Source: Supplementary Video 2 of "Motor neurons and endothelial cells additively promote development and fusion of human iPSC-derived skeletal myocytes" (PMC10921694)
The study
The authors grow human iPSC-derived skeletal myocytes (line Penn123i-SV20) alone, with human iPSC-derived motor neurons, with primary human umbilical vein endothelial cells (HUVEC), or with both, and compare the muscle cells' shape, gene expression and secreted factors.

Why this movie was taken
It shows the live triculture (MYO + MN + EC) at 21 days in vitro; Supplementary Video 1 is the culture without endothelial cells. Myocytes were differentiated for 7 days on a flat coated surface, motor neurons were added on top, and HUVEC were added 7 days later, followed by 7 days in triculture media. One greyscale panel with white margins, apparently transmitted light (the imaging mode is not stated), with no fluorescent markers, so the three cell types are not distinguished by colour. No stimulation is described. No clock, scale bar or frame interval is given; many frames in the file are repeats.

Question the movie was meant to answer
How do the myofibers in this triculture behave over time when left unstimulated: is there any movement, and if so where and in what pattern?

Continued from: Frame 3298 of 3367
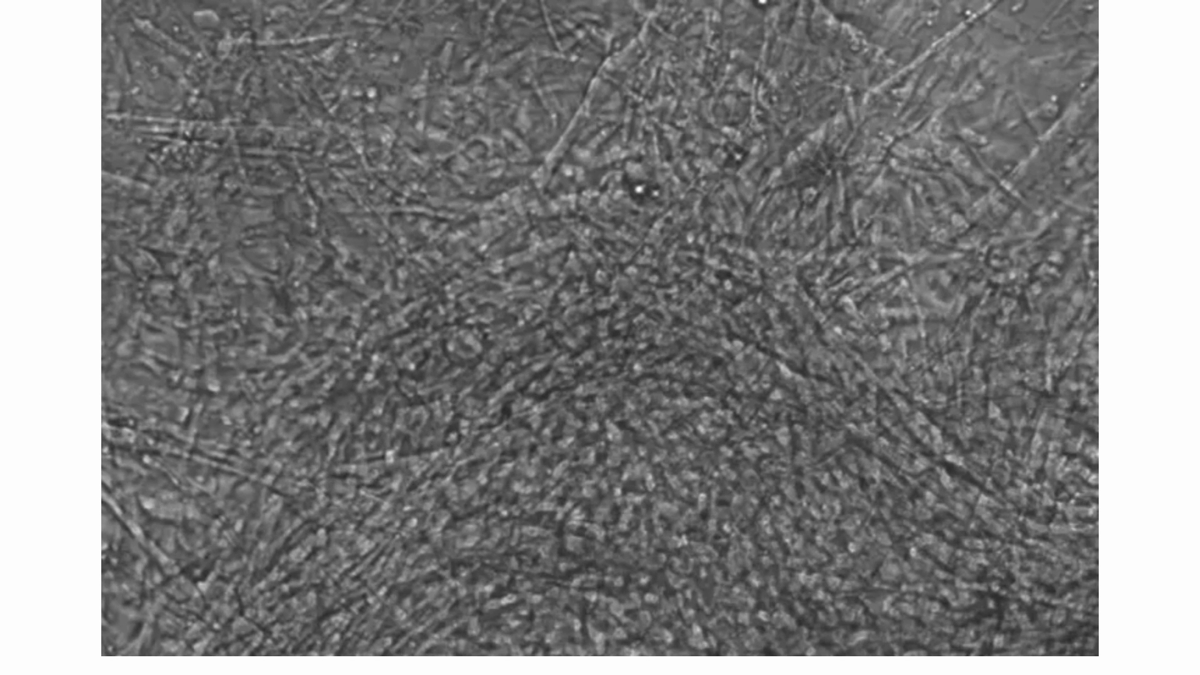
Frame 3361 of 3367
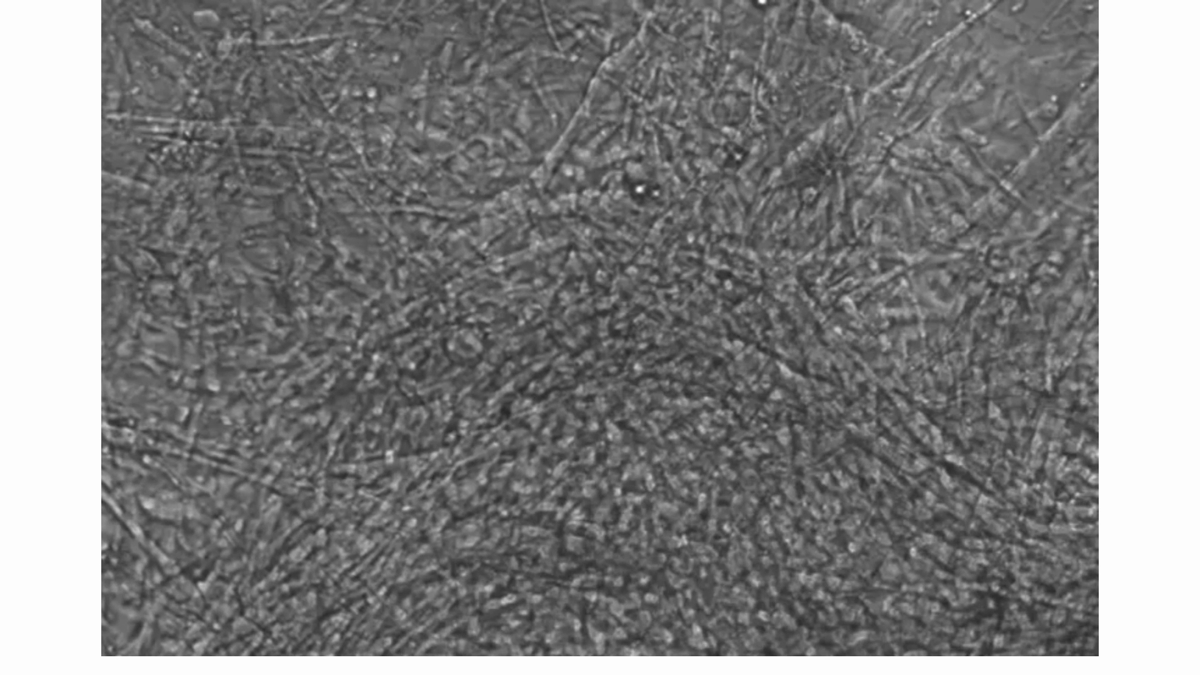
The thick process at the sparser edge ends the stretch contracted. It eases to about half its shortening by frame 3319, then shortens again at about frame 3325 and is still held at frame 3361. Because the second contraction starts before the first has worn off, calcium from successive activations may be adding up, as in a partly fused tetanus; that is a guess, since no calcium signal is recorded.

The left-hand bundle finishes one beat, makes another from about frame 3330 and is relaxing at the end. Through the movie the culture has therefore shown spontaneous, local contraction: a bundle beating regularly, a patch higher on the same limb beating at about half that rate, and a thick process contracting sporadically and then more often. The right-hand limb has stayed still. Calcium imaging and acetylcholine receptor blockade would test whether the motor neurons drive any of these sites.

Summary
Myofibers in this unstimulated triculture contract spontaneously, at a few local sites and on separate rhythms. Times are frame numbers, because the real interval is unknown. Each contraction probably follows calcium release and actin-myosin shortening, and adhesion and recoil return the fibers to place, so the sheet keeps its architecture from frame 1 to 3361.

The left-hand limb of the arcing bundles beats throughout, about every 43 frames (range about 35 to 47), apart from one pause between about frames 60 and 130. It jumps toward the crowded central mass within about 6 to 12 frames and slides back more slowly, travelling about 0.4% of the field width. The small bright body on its slender process moves with it, so the shift seen between frames 596 and 603 was one of these beats. A third patch, higher on the same limb, contracts about every 60 to 100 frames.

The thick process running from the sparser edge into the sheet contracts 13 times, near frames 151, 325, 487, 841, 1735, 2293, 2461, 2635, 2881, 3043, 3127, 3259 and 3325. It is usually held short for about 30 to 55 frames, and it is still shortened at frame 3361.

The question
Yes, the fibers move, and the movement is spontaneous in the sense that no stimulus is described. It is local, not sheet-wide: the left limb, a patch in the central mass that moves opposite to it in the same rhythm, the third patch, and the thick process with the cells at its ends. The right-hand limb and most straight processes at the edge show no resolvable contraction. The left limb is regular; the thick process is irregular, with rests of up to about 900 frames, and becomes more frequent near the end. Its contractions start at many points of the limb's cycle, so these sites are not synchronised with each other.

The movie does not show the trigger. Stem-cell-derived myotubes can fire by themselves (PMC4672046), while in another co-culture blocking acetylcholine receptors stopped spontaneous contractions (PMC7599749). The companion MYO + MN movie also shows spontaneous movement, there spread over crossing fibers with largely shared timing. Endothelial cells are therefore not needed for contraction, and one field of each culture cannot show whether they change it.

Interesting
First, three rhythms coexist within one limb of the arc and its neighbour. During the left limb's pause the third patch contracted, near frame 103, so one pacemaker for all is unlikely. Separate membrane excitability or separate motor neuron inputs could explain this. Confidence in the independence is high, in the cause low. Calcium imaging of fibers and neurons together, with tubocurarine, would separate the two.

Second, the two ends of the thick process approach each other by about 1% of the distance between them while its middle stays nearly still, and the left limb is tugged sideways each time. The fiber probably works against elastic neighbours and the surface, so cells can be linked mechanically without firing together. Confidence is good for the pattern. Traction-force measurement would show how much tension this small shortening hides, and whether the still right-hand limb is pulling nearly isometrically.

Third, the late contractions of the thick process come closer together, and the last begins before the previous one has worn off. Rising nerve firing, a depolarising membrane or slowing calcium reuptake could each do this. Confidence in the cause is low. Intracellular recording during a longer movie would test it.

